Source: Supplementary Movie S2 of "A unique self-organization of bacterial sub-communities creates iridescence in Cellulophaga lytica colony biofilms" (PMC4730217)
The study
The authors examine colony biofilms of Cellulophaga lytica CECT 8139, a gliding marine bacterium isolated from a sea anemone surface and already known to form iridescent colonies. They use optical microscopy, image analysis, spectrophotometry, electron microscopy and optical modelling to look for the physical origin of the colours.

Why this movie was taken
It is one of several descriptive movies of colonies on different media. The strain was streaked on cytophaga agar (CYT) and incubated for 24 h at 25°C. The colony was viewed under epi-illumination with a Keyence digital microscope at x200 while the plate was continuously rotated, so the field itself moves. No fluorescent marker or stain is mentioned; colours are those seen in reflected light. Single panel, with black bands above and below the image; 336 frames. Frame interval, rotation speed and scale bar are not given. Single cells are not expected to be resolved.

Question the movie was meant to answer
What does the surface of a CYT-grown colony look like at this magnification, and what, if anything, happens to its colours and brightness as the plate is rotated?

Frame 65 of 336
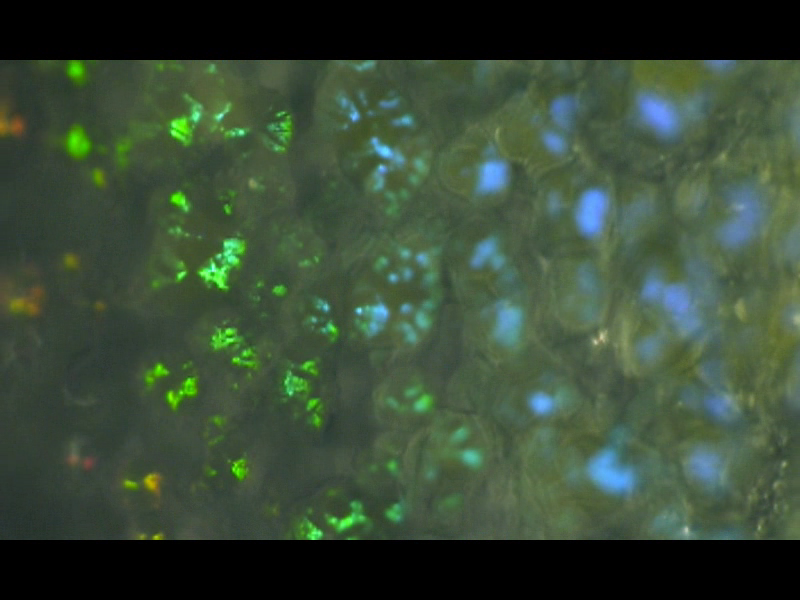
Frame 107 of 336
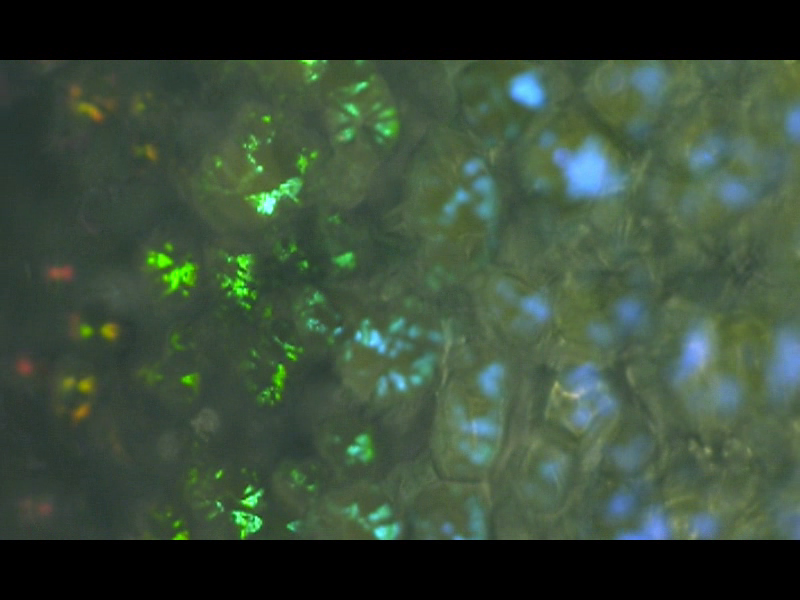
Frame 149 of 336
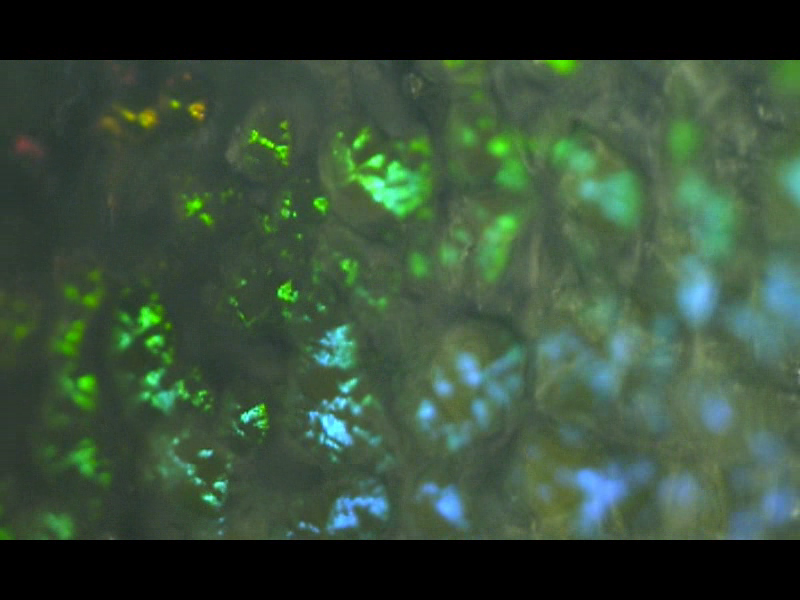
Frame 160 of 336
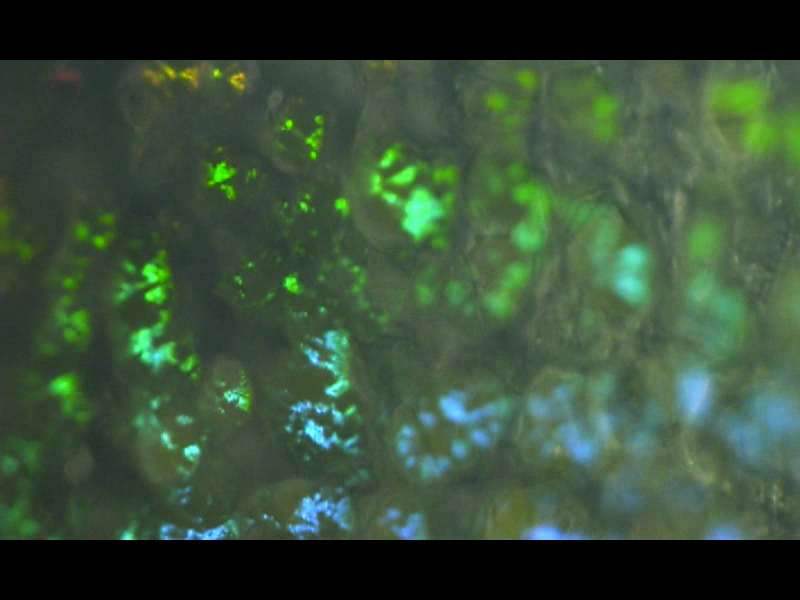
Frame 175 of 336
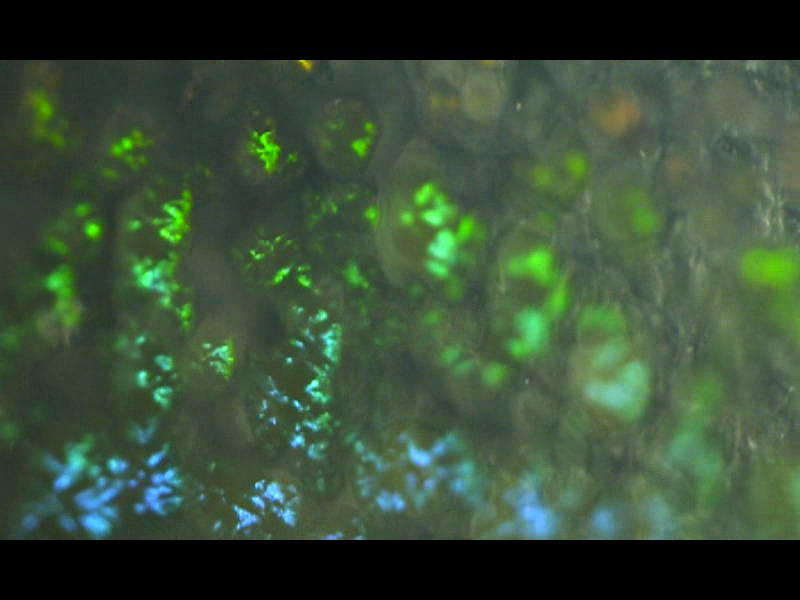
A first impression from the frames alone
Paired wedges in the smallest compartments share one axis that stays still while the colony turns. Seen: several neighbouring small compartments each show two lobes or wedges facing each other across a dull centre. In frames 86, 96, 105, 107 and 115 the pairs lie along nearly the same lateral axis, although the film turns by a few tens of degrees; lobes are exchanged or added by 125. Known: a flat pack with a single rod direction would have its pattern carried round by the turn. Inference: each small compartment may hold rods arranged in circles or spokes around a centre, a full-turn alignment defect, so the light always picks out the same two sectors. The notes found a fixed-facing sector clearly in one green compartment; this would make it a repeated building unit of the film.

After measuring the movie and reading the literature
A few colony spots keep bow-tie glints
In colonies of an iridescent gliding bacterium, a minority of round patches glint as two facing wedges that keep pointing the same way while the plate turns, which may mean that their rod-shaped cells lie in rings around a centre, though cell direction was not imaged across a patch.

First, what could not be tested: no image here maps rod direction across a whole patch, so the cause of the bow-tie pattern is inferred. And the pattern is uncommon in this film. When patches were followed without choosing them by eye, only 1 of 71 tracks stayed mostly lateral, and the average was at chance.

The colours of Cellulophaga lytica come from rods packed like a crystal, which send light to the camera only when they lie suitably. Turning the plate therefore tests how rods lie in each patch. The film turned 31° over the stated frames and 275° in all. Of four hand-picked patches, two kept a near-lateral lobe axis for 97° and 83° of turn, with slopes of 0.29 and 0.14 instead of 1, while the line joining them swung with the film. The third held over the short window only, and the fourth was irregular. Light moves round pair A in colony coordinates, so different cells are lit in turn.

Stronger support comes from Movie S3, on nutrient-poor agar. Some large patches show sharp wedges tapering to a centre. The field's axis was lateral in 29 of 29 sampled frames over 283°; among individual tracks 4 of 40 were strictly lateral and 17 of 40 at least half the time, mean 0.44 against chance 0.28. Movie S1 did not show it. In Movie S5, under ring light, one round patch was coloured round most of its rim in later frames, but only partly at first.

For the few clear patches, rods arranged about a centre explain the glints best: two opposite sectors always meet the light. The probable lateral camera tilt, with the rule that C. lytica diffracts when light crosses the rods (PMC12376047), favours rings over spokes. That is inference. Random domains remain the best account of most patches in S2, and cannot be excluded for its two pairs alone. A curved surface may contribute, since the lobes of pair A differ in colour.

The source paper pictures bow-ties in Fig. 1d, Fig. 2f and Dataset S4, but describes only speckles and domains. Figs 3 to 5 and Dataset S5 cover micrometre sections, spectra and parallel-rod models. The nearest opened result is radial alignment across whole cocultured colonies, in a paper that calls monoculture domains randomly oriented. What would be new is ring-like domains in some monoculture patches, a new case of known optics. Imaging rod direction across one S3-type bow-tie would decide it.

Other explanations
1. Mosaic of randomly oriented domains, those facing the light flashing in turn. For: S2 at chance in 71 tracks, no green or blue lateral excess, and it is the accepted account for C. lytica monoculture. With 71 tracks, one or two chance pairs are possible. Against: opposed wedges sharing a centre over a field-wide 283° in S3, which chance does not give. About 0.25 for A and B, 0.05 for S3 bow-ties; it is the best account of most S2 compartments.
2. Surface shape alone (dome or pit). For: round outlines, agar digestion by this species, different lobe colours in A. Against: a tilted slope should give one highlight, not two opposite wedges meeting at a centre; not modelled here. About 0.15.
3. Optical artefact (astigmatism, defocus, stretching). Against: neighbouring green and blue specks are not laterally doubled; lobes differ in colour. About 0.03.
4. One flat rod direction carried round by the plate. Came out against for A and B: slopes 0.29 and 0.14, not 1. Not excluded for Red1 (slope 0.70).

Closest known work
Nearest opened: PMC12376047. C. lytica PlyA2 in coculture aligns radially across the colony and diffracts only when light is perpendicular to the rods; spots vanish after a 90° in-plane turn. Same: species, optical rule, alignment about a centre. Differs: coculture, whole-colony scale, radial; its monoculture is described as randomly oriented domains. Left as new: a fixed opposed-wedge pattern in some monoculture compartments, and its reading as small ring-like domains (untested).
PMC7276552 (opened by word search, a check: no match for vortex, circular, concentric, bow, radial): IR1 lattices and angle-resolved scattering. PMC3531331 (opened by word search, a check: no match). PMC10425352 (opened by word search): colony-scale concentric colour bands, no circular rod domains found.
Seen in search only: PMC7784876, PMC9131120, PMC7918930. Vortices of gliding flavobacteria are a lead from memory; search 29 did not return that paper.

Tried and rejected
Went against the reading: unselected S2 tracks are at chance, 1 of 71 and 1 of 48. Whole-frame chroma autocorrelation finds no lateral axis in S2 (0 of 28 frames) or S1 (13%), though it finds it in 29 of 29 S3 frames; in S2 it is also pulled by the vertical focus band, and its amplitude values are not interpretable. Only 4 of 40 S3 tracks pass the strict test; lab resultant exceeds colony resultant in 24 of 40 in S3, and in 32 of 71 and 17 of 48 in S2. Red1 and Orange are not support. Long-wavelength lateral pairing weakens outside frames 52-163 (38%).
Limits of a check: fixed window, incomplete recentring, loose specks and possible duplicate tracks, so its counts are rough.
The first S5 crop missed the ring centre; redone in a check.
Rejected: 'repeated building unit of the film' for S2. Dropped: the earlier size estimate, because scale bars disagree.

